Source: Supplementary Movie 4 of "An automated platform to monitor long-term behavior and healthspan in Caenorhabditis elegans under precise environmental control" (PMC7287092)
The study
The authors built HeALTH, an automated microfluidic system that houses C. elegans one per chamber, controls temperature and food, and records each animal's behaviour through adult life under different genetic and environmental conditions.

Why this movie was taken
It is one of three example time-lapses (Movies 4-6) of single wild-type (N2) worms given bacterial food (E. coli HB101) at OD600 10, the highest of three levels tested. The worm was kept at 20 °C and OD600 10 from L4 to day 1 of adulthood, then at 25 °C and OD600 10 from day 2. Short clips from successive ages are joined; a label in the frame gives the stage (L4, then day of adulthood). Single panel: one circular chamber, 1.5 mm across, perfused with bacterial suspension. Monochrome camera, red LED ring lighting, no fluorescent marker. Recordings were 10 s at 14 frames per second; the movie plays at twice real speed. No scale bar or clock is mentioned.

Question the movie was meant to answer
How do the appearance and movement of one worm in the chamber compare across ages, from L4 to the end of its life, at this food level?

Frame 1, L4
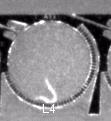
The system is a single hermaphrodite *C. elegans* living in liquid, with bacterial suspension perfused through a chamber whose narrow side channels hold the animal in. Its movement comes from four bands of body-wall muscle, dorsal and ventral, pulling against a pressurised body and elastic cuticle. Cholinergic motor neurons excite one side while GABAergic neurons relax the other, and proprioceptive feedback helps pass each bend along the body. The pharynx pumps bacteria into the intestine, and food signals, including dopamine and serotonin, help set whether the worm roams, dwells or rests.

The experiment follows this one animal from L4 to the end of life on abundant food, with a shift to 25 °C at day 2 that in other work speeds growth, reproduction and ageing. Movement thus reads out the combined health of muscle, neurons and metabolism.

Here the worm is a last-stage larva, slender and about 0.7–0.8 mm long judged against the chamber width, so it still has adult growth ahead. Its body scatters light evenly and holds a sharp mid-body bend with an opposite curve toward one end, which fits alternating dorsal and ventral contraction in a well-toned animal. A single frame cannot show whether it is swimming, turning or pausing, and I cannot tell head from tail.

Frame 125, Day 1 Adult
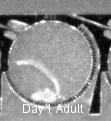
During the L4 clip the larva is dwelling rather than swimming. It stays by the chamber wall and reshapes its bends over seconds, the deep mid-body bend opening while the counter-bend near one end sharpens. *C. elegans* thrashing freely in liquid beats about twice a second, so the motor circuit is probably running its slow, crawling-like pattern, as expected in dense food. Drowsiness before the moult could also slow it, though the bending shows it is not fully quiescent.

By day 1 the animal has become an adult, about 1.1 mm long against roughly 0.8 mm before, and visibly thicker. Its mid-body now looks paler than its ends, perhaps because the gonad and forming embryos have changed how it scatters light. A granular heap about 0.4 mm wide has appeared beside the wall. It is most likely laid eggs, meaning reproduction has begun, but individual eggs are not resolved and clumped bacteria could contribute. The adult's gentler curve is one posture, not yet evidence of speed.

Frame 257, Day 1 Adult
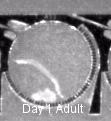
The young adult is dwelling almost in place, probably because dense food suppresses locomotion, not because its muscles are failing. Over roughly nine seconds of recording, its main curve persists without a full swimming beat or any net travel. The end beside the heap swings outward early, by about 0.1 mm, then largely holds its new angle, while the opposite end makes only small back-and-forth shifts. Local muscle contraction or relaxation could reshape the end without the motor circuit sending a bending wave down the whole body.

In other work, plentiful food promotes dwelling through serotonin, and satiety can bring on quiescence through TGF-β and cGMP signalling. The small posture changes argue against complete immobility, but pharyngeal pumping is not resolved, so feeding, resting and dwelling cannot be separated. The presumed egg heap does not visibly grow, and no laying event is seen. The paler mid-body persists, so it is not peculiar to one posture.

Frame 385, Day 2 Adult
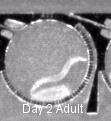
The animal is probably at or near peak egg production. Between the day 1 and day 2 clips the heap spreads from about 0.45 to 0.7 mm wide, as expected if its gonad keeps turning yolk-fed oocytes into embryos and HSN neurons keep driving the vulval muscles to lay them. No laying is caught, and trapped bacteria could add bulk. The worm is stouter and slightly longer, about 1.3 mm, so growth continues into adulthood.

The motor circuit opens the clip with a fast whole-body bend. In under a second the worm pulls from a shallow S into a deep one: the end nearer the heap moves about 0.3 mm inward, while the opposite end lifts away and begins a new counter-bend. Dorsal and ventral muscles must therefore be recruited along most of the body. Over the next eight seconds the mid-body stays roughly in place, but the heap-side end curls down, straightens outward, then curls again until it reaches the heap's edge, and the opposite end extends to the wall. This fits active dwelling with capable muscles. The absence of sustained swimming need not reflect food alone: the authors report that worms in these chambers shift from swimming to a crawling-like gait as their growing bodies become confined. The warmer setting may raise activity, but one clip cannot separate that from age or a momentary change of state.

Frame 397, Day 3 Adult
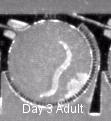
The motor circuit produces more fast bends as the day 2 clip ends, so muscle weakness is an unlikely reason for the dwelling. In the last half second or so, the end touching the heap uncurls and swings outward by about 0.2 mm. The opposite tip blurs and flicks, then returns to the wall. Food-induced dwelling, or confinement of a now stout body, explains the lack of travel better.

By day 3 the worm holds a full S-bend in open fluid, so alternating dorsal and ventral contraction still shapes the whole body. Its length stays near 1.3 mm, suggesting that early adult growth is slowing. The presumed egg heap has shifted along the wall and become ragged, but it is no larger. At 25 °C eggs usually hatch within a day, so hatchlings may be leaving through the narrow channels as new eggs arrive. Flow or the worm could also have broken up the heap.

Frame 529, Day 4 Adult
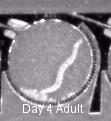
The day 3 adult switches from near-stillness to a brief bout of travel, so its locomotor circuit still recruits the whole body. For about three seconds of recording only the end in open fluid relaxes its curl. Within the next second and a half or so, that end sweeps nearly 0.5 mm and hooks the opposite way, while the other end advances, reaching about 0.25 mm over some three seconds. Bends shift along the body from the advancing end toward the hooking end, as a propulsive wave should. The worm then holds a deep S, with smaller changes at its tips. Premotor interneurons probably engaged the dorsal and ventral motor neurons briefly before dwelling resumed. The hooking end looks more finely tapered, hinting that it is the tail and the motion forward.

By day 4 the worm is still about 1.3 mm long, so growth has nearly plateaued. The presumed egg heap now lies mostly at the opposite end of the lower wall and covers less area, so clearance probably matches or exceeds laying. At 25 °C self-sperm typically run low around this age, but flow or the worm could also have scattered it.

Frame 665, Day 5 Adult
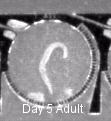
The day 4 adult settles into the quietest state so far. Over about eight seconds of recording, it holds its shallow S while the end away from the heap swings some 0.05 mm and gradually returns. No bending wave passes along the body, so premotor circuits are probably not driving locomotion. Satiety quiescence or a pause within dwelling could explain this. Early motor ageing is possible, but one still clip cannot show it.

By day 5 the worm has moved and bent its blunter end, probably the head, into a tight hook, so its muscles and cuticle still allow strong bending. The opposite end tapers finely, as a tail does. Length remains near 1.3 mm, supporting the growth plateau.

The presumed egg deposit has shrunk to two smaller clumps, so clearance has exceeded new laying. This fits sperm depletion, after which hermaphrodites lay unfertilised oocytes, but flow or the worm's movement could also have removed material.

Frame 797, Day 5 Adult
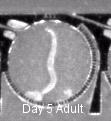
The day 5 adult is clearly active, so its stillness at day 4 was probably a temporary quiet state rather than lasting motor decline. Over about nine seconds of recording, its hooked end opens, curls again, then straightens toward the far wall and finally bends the opposite way. Muscle on both sides of that end therefore still contracts strongly, presumably under alternating motor-neuron drive. Meanwhile the other end forms a new counter-bend and swings into the larger clump within about three and a half seconds, turning the body from a hook into an S. As it does, the hook slides outward and runs off its own tip over some four seconds. That is what a slow bending wave passing from the clump end toward the hooked end would do. The mid-body travels little, so this looks like active dwelling or a brief reorientation rather than sustained swimming, though faster beats could be missed.

The hooking end narrows finely when straight. A wave running toward it would also make it the tail if the worm were moving forward, so my head-tail assignment is now uncertain. The contacted clump shifts and spreads by roughly 0.05 mm, supporting the idea that the worm can redistribute its own deposit. No laying is seen.

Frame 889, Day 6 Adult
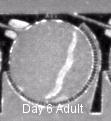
The day 6 adult is dwelling quietly, with muscle activity visible mainly at one end. During about six seconds of recording, the end away from the deposit bends toward the wall over the first two to three seconds, then extends and straightens back, a swing of about 0.12 mm. The shallow S along the rest of the body and the opposite end barely change. This could be slow foraging-like head movement without a bending wave being sent down the body, though which end is the head remains unclear. Compared with day 5's large bends, this is less active, but satiety can produce the same picture as early neuromuscular decline, so one clip does not establish ageing.

The deposit has fallen from two clumps to a thin remnant along the lower wall, so clearance has again outpaced any new laying. That fits reproduction tapering off as self-sperm run out, with hatchlings or debris leaving through the channels, but flow could also have flushed it. Body length stays near 1.3–1.4 mm, so the growth plateau holds and there is no obvious shrinkage.

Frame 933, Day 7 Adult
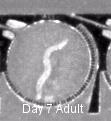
The day 6 adult ends its clip almost still. Over roughly three seconds, judged by frame count, the end away from the deposit eases about 0.05 mm toward the wall and the adjoining body straightens slightly, while the opposite end stays in place. Muscle tone is probably shifting slowly without a travelling wave, which supports quiet dwelling or satiety quiescence but cannot exclude early motor decline.

By day 7 the worm has left that place and holds a deeper S, with clear opposing bends. Its dorsal and ventral muscles can therefore still shape the whole body, so day 6's stillness was not a fixed loss of bending. Speed remains untested in this single posture. Length stays near 1.3 mm, giving no sign of shrinkage.

A small compact patch now sits beside the lower end, with faint, diffuse material in the fluid nearby. Unfertilised oocytes, remaining eggs or clumped bacteria could form it, but nothing suggests renewed heavy laying.

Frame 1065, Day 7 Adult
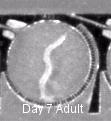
The day 7 adult is dwelling in place while one end searches from side to side, so local motor control outlasts whole-body travel in this clip. Over about nine seconds of recording, the end away from the deposit reverses direction several times, swinging up to about 0.14 mm and briefly hooking at its tip before extending toward the wall. The mid-body S stays nearly fixed, so no full bending wave is evident, though faster beats could be missed.

This pattern favours that end being the head. In other work, head and neck muscles have their own motor neurons, including RMD and SMD, and can bend while the body stays put. The opposite end looks narrower as it slides about 0.07 mm into the presumed deposit, as a tail might.

Dense food could produce this local searching. In other studies, severely aged worms also keep head movements after losing locomotion, but day 7's posture alone does not show that decline. The deposit does not clearly grow, and no laying is seen.

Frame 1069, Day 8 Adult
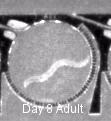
The day 8 adult can still reposition itself and bend its whole body, so its motor system has not failed by this age. Since the day 7 clip it has left the deposit and now spans open fluid in a shallow S with alternating bends, one tip reaching the wall. That posture requires opposing dorsal and ventral contraction along the body, but says nothing about speed. In other work, motor-neuron output declines before muscle does, so slowing could already be under way without showing here.

Length is about 1.35–1.4 mm, still without shrinkage. The body now scatters light less evenly: the quarter nearest the lower wall has a paler core between brighter edges. Gonad or intestinal changes, or yolk redistribution, could cause this, as could focus or body rotation.

The deposit is a thin strip about 0.3 mm wide, with faint material still nearby. This supports little or no ongoing laying, though flow may also clear it.

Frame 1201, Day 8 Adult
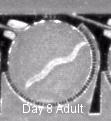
The day 8 adult still generates and passes on bends, but slowly and without net travel, so its motor circuit is working at a low rate. Over about nine seconds of recording, the end near the side wall sweeps roughly 0.3 mm along it, curls inward, then reverses and forms a new counter-bend at its tip. Meanwhile the bend behind that tip shifts about 0.2 mm farther along the body, and the opposite end loses its hook but stays nearly in place.

In other work, motor neurons pass bends along the body partly by sensing curvature in neighbouring segments. Bends moving away from the active end would fit a slow forward wave if that end is the head, though its fine taper leaves a tail-led reversal possible. Dense food could favour this slow pattern, as could early age-related slowing.

The uneven scatter largely evens out within seconds, so body roll or focus explains it better than the tissue changes I raised earlier. The deposit does not grow.

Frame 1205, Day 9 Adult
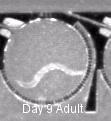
The day 9 worm can still bend its whole body, so neither its muscle nor its cuticle has lost the ability to form opposing curves. A day after the last clip it lies in a different place, with a broad central arch and a counter-bend on each side, deeper than the day 8 posture. Alternating dorsal and ventral contraction probably shapes it, though one posture says nothing about speed and a worm at rest can hold such curves.

Length stays near 1.4 mm, so there is still no shrinkage. The quarter of the body at the free end scatters less light, with a pale rim around a dimmer core. My day 8 note put a similar pattern down to roll or focus. Its return leaves room for a real change in intestine, gonad or yolk, but only if it persists as the worm moves.

The deposit is a small patch in about the same place and no larger, consistent with little or no laying.

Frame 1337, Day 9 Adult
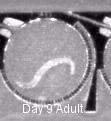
The day 9 adult still drives strong bends through roughly half its body, while the other half stays almost fixed, so it is dwelling rather than travelling. Over about nine seconds of recording, the end by the side wall swings some 0.55 mm away from the deposit, mostly in the first three seconds, and holds that bend for about three more. It then reverses, its tip moving about 0.5 mm in the last three seconds to finish hooked the other way. The central arch flattens and re-forms with this sweep, but the far curve barely shifts.

Muscle on both sides therefore still contracts, and the motor circuit can switch between them. The searching favours the active end as the head. Its second bend argues less clearly: that curvature spreads outward from the central arch to the tip, and the first bend runs off the tip ahead of it, instead of bends starting at the tip and moving inward. Head steering with the body at rest, or a brief backward-like or tail-led wave, could each look like this. Dense food could favour such dwelling, but in other work ageing worms also lose whole-body movement before head movement.

The dim-cored quarter persists, yet it hardly moves, so tissue change and body orientation remain unseparated. The deposit does not visibly grow.

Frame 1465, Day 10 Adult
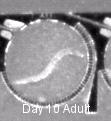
The day 10 adult is dwelling, with movement confined mainly to one end, so its motor circuit still produces local bends but shows no full travelling wave here. For nearly two seconds of recording it is almost still. Over the next second and a half the end away from the side wall uncurls and swings about 0.2 mm toward the lower wall, and its curve shifts a little farther into the body. It holds this for some five seconds, then drifts back about 0.06 mm. The mid-body keeps its shallow S and the opposite tip barely moves. The range is well below day 9's sweep, which may reflect falling motor-neuron output, but dense food or satiety quiescence could do the same in one clip.

The fairly straight, 1.4–1.5 mm body still shows no shrinkage. The half nearer the side wall scatters less light than the other throughout, whereas at day 9 the dim quarter lay at the opposite side of the chamber. The worm could have turned round or rolled, so a tissue change and body orientation remain unseparated. The small deposit does not grow, again suggesting little or no laying.

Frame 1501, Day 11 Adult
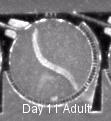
The day 11 adult stays in place but still drives quick bends at one end, so local motor output persists late in a life spent mostly at 25 °C. In little more than two seconds of recording, the end beside the side-channel opening uncurls for about a second and a half, swings back some 0.2 mm in the next half second or so, then partly straightens. The neighbouring bend deepens with the swing, while the opposite end stays against the lower wall. This fits head searching, with bends fading before they recruit the rear. The swing matches day 10's in size but is about twice as fast, so that clip's slow movement was not a steady decline. Two consecutive clips without a full travelling wave also fit age-related loss of whole-body drive, though this excerpt is short.

Length is about 1.45–1.5 mm, still without shrinkage, and the body scatters light more evenly, which favours roll or focus over tissue change. The deposit does not grow. A faint hooked patch in the chamber stays still, more likely settled bacteria or debris than a moving larva.

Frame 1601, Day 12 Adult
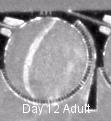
The day 11 adult keeps dwelling but ends its clip with a strong local bend, so the motor circuit at that end can still reverse the curve. Over about six seconds of recording, the end by the side-channel opening first straightens and creeps less than 0.1 mm toward the wall. In the last two and a half seconds or so, it hooks the other way, its tip sweeping about 0.3 mm. The bend grows back from the tip, but the mid-body moves little and the far tip stays put. This fits head searching that fails to recruit the rear, whether through food-induced dwelling or age.

By day 12 the worm has relocated and spans the chamber in one shallow arch. That needs less opposing contraction than an S, but one posture does not establish weakness. It measures roughly 1.5–1.6 mm, with no sign of shrinkage. The deposit is reduced to faint traces and diffuse clumps lie elsewhere, suggesting that flow or the worm cleared loose material without evident new laying.

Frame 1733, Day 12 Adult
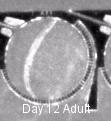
The day 12 adult shows no detectable movement, the first clip in which neither end searches. Over about nine seconds of recording, judged by frame count, both tips and the central arch keep their place relative to the chamber walls; the slight common shift of worm and chamber is camera or stage drift. Even the quiet clips at days 4 and 6 included swings of about 0.05 mm at one end, so motor output has dropped below anything seen before.

Satiety quiescence, severe neuromuscular decline and recent death could all look like this. In other work, wild-type worms at 25 °C often die around this age, and head movement tends to outlast travel, so its absence makes advanced decline more plausible. The worm relocated since day 11, probably under its own power, although flow could have carried it. Pharyngeal pumping is unresolved, so survival remains open until a later clip shows movement or continued stillness.

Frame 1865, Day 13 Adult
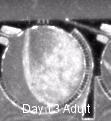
The worm has probably lost motor function and may be dead: day 13 is a second consecutive clip without detectable movement. Over about nine seconds, its tips and smooth single curve stay put, with none of the end-searching seen through day 11. Severe neuromuscular failure or death now looks likelier than satiety quiescence, but unresolved pharyngeal pumping leaves survival unproven. The body has rotated since day 12, which may reflect a last bout of movement or passive displacement by flow.

A dense, granular mass now fills much of the chamber on the concave side of the body, while the other side stays clear. It is most likely trapped bacteria, because the visible part of the neighbouring chamber has no such mass, arguing against a general rise in food density. The body forms part of its border, so the inert worm probably obstructs flow and no longer stirs or eats the bacteria, though clogged side channels could start the build-up.

The mass is not itself a sign of death. In a companion recording at the same food level (Movie 6), a similar haze surrounds a motionless worm at day 11, yet it is gone at day 12 and the worm lies in new postures at days 12 and 13. That worm may have lived through it or been moved by flow. Length here remains about 1.5 mm, without clear collapse or decay.

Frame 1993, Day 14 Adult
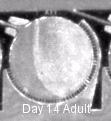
The worm is now most likely dead. Its single curve lies in almost the same place relative to the chamber as at day 13, within about 0.05 mm, and neither tip moves over roughly seven and a half seconds of recording, judged by frame count. Satiety quiescence would be unlikely to leave the same posture a day later, so this strengthens the case for death over rest. Profound paralysis remains possible, since pharyngeal pumping is unresolved and brief movements between clips could be missed.

The presumed bacterial mass has lost its clumps and spread into the formerly clearer space between the upper body and the mass. Continued trapping, perhaps with growth, would explain this if nothing stirs or eats the bacteria. The far side stays mostly clear, so the body still acts as a barrier.

The lower body is now hard to tell from the mass. Early tissue breakdown could reduce its scattering, but the packed bacteria and brighter image could equally hide it, so decay is not established.

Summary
A pressurised, elastic body bent by opposing dorsal and ventral muscles lets this worm move. Motor neurons drive those muscles, and food, age and the fit of the body in its chamber probably set how often and how fast they do so. The L4 larva, about 0.8 mm long, dwelt by the wall, slowly reshaping its bends. It grew to 1.1–1.2 mm by day 1 and 1.3 mm by day 3, then lengthened only slowly, to about 1.5 mm by days 10–11. A heap, probably of eggs, appeared at day 1 and peaked around day 2. It shrank to a remnant by day 6, consistent with reproduction tapering off. Dwelling prevailed, broken by a fast whole-body bend and flicks at day 2, brief travel at day 3 and large bends at day 5; days 4 and 6 were quiet. From day 7 to day 11, bending was mostly at one end, still strong at days 8, 9 and 11. No movement was detected in the day 12, 13 or 14 clips, and an almost unchanged posture from day 13 to day 14 makes death likely by then. A mass, probably of bacteria, filled much of the chamber.

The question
The movie answers this partly. Appearance compares clearly: slender at L4, stout and most of its final length by day 3, little changed in outline through day 11, then one smooth, immobile curve, beside a dense mass at days 13–14. Movement does not decline steadily. Active clips (days 2, 3, 5, 8 and 9) alternate with quiet ones (days 4 and 6), sustained swimming never appears, and local bending continues through day 11 before stopping by day 12. The lack of swimming cannot be put down to food alone, because the authors report that worms in these chambers move in a more crawling-like way once their size confines them. Clips of about ten seconds cannot separate satiety from ageing, the temperature shift coincides with adulthood, and one worm cannot show a food effect. The exact time of death is unresolved.

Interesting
First, one end kept bending through day 11 while the rest mostly stayed put, then stopped by day 12. Head circuits may outlast whole-body drive, or dense food and confinement may suppress travel. Bends moved inward from the active end at days 8 and 11 but outward toward it late on day 9, so bend direction does not settle which end is the head. In other work, transmitter release by motor neurons falls from about day 7, before muscle weakens [PMC3895751]. I am moderately sure of the pattern but not of the cause. Removing food in old age, with calcium imaging of head and body motor neurons, would separate these.

Second, the presumed eggs dwindled after day 2. Reproduction may have slowed as self-sperm ran out, with hatchlings leaving, but flow could also remove eggs; in another device, side channels 25–30 µm wide let eggs and young larvae wash out [PMC7530743]. The two companion worms at this food level also lost their heaps by about day 6. One worm at the lowest food level kept a compact deposit past day 10, so such a heap need not be only eggs that hatch. My confidence is moderate. Counting eggs at higher magnification, collecting outflow larvae and testing mated worms would help.

Third, the granular mass was first seen at day 13, after movement had stopped, and bordered the body. Similar masses appear in both companion worms at this food level, beside motionless bodies, but not in the one low-food worm compared. In one companion the mass cleared within a day and the worm then lay in a new posture, so the mass does not prove death. Loss of stirring and feeding may let bacteria accumulate, or clogging may have come first and harmed the worm. The barrier is clear, the causal order uncertain. Continuous recording with labelled bacteria, pharyngeal-pumping measurements and empty or paralysed-worm chambers would test it.

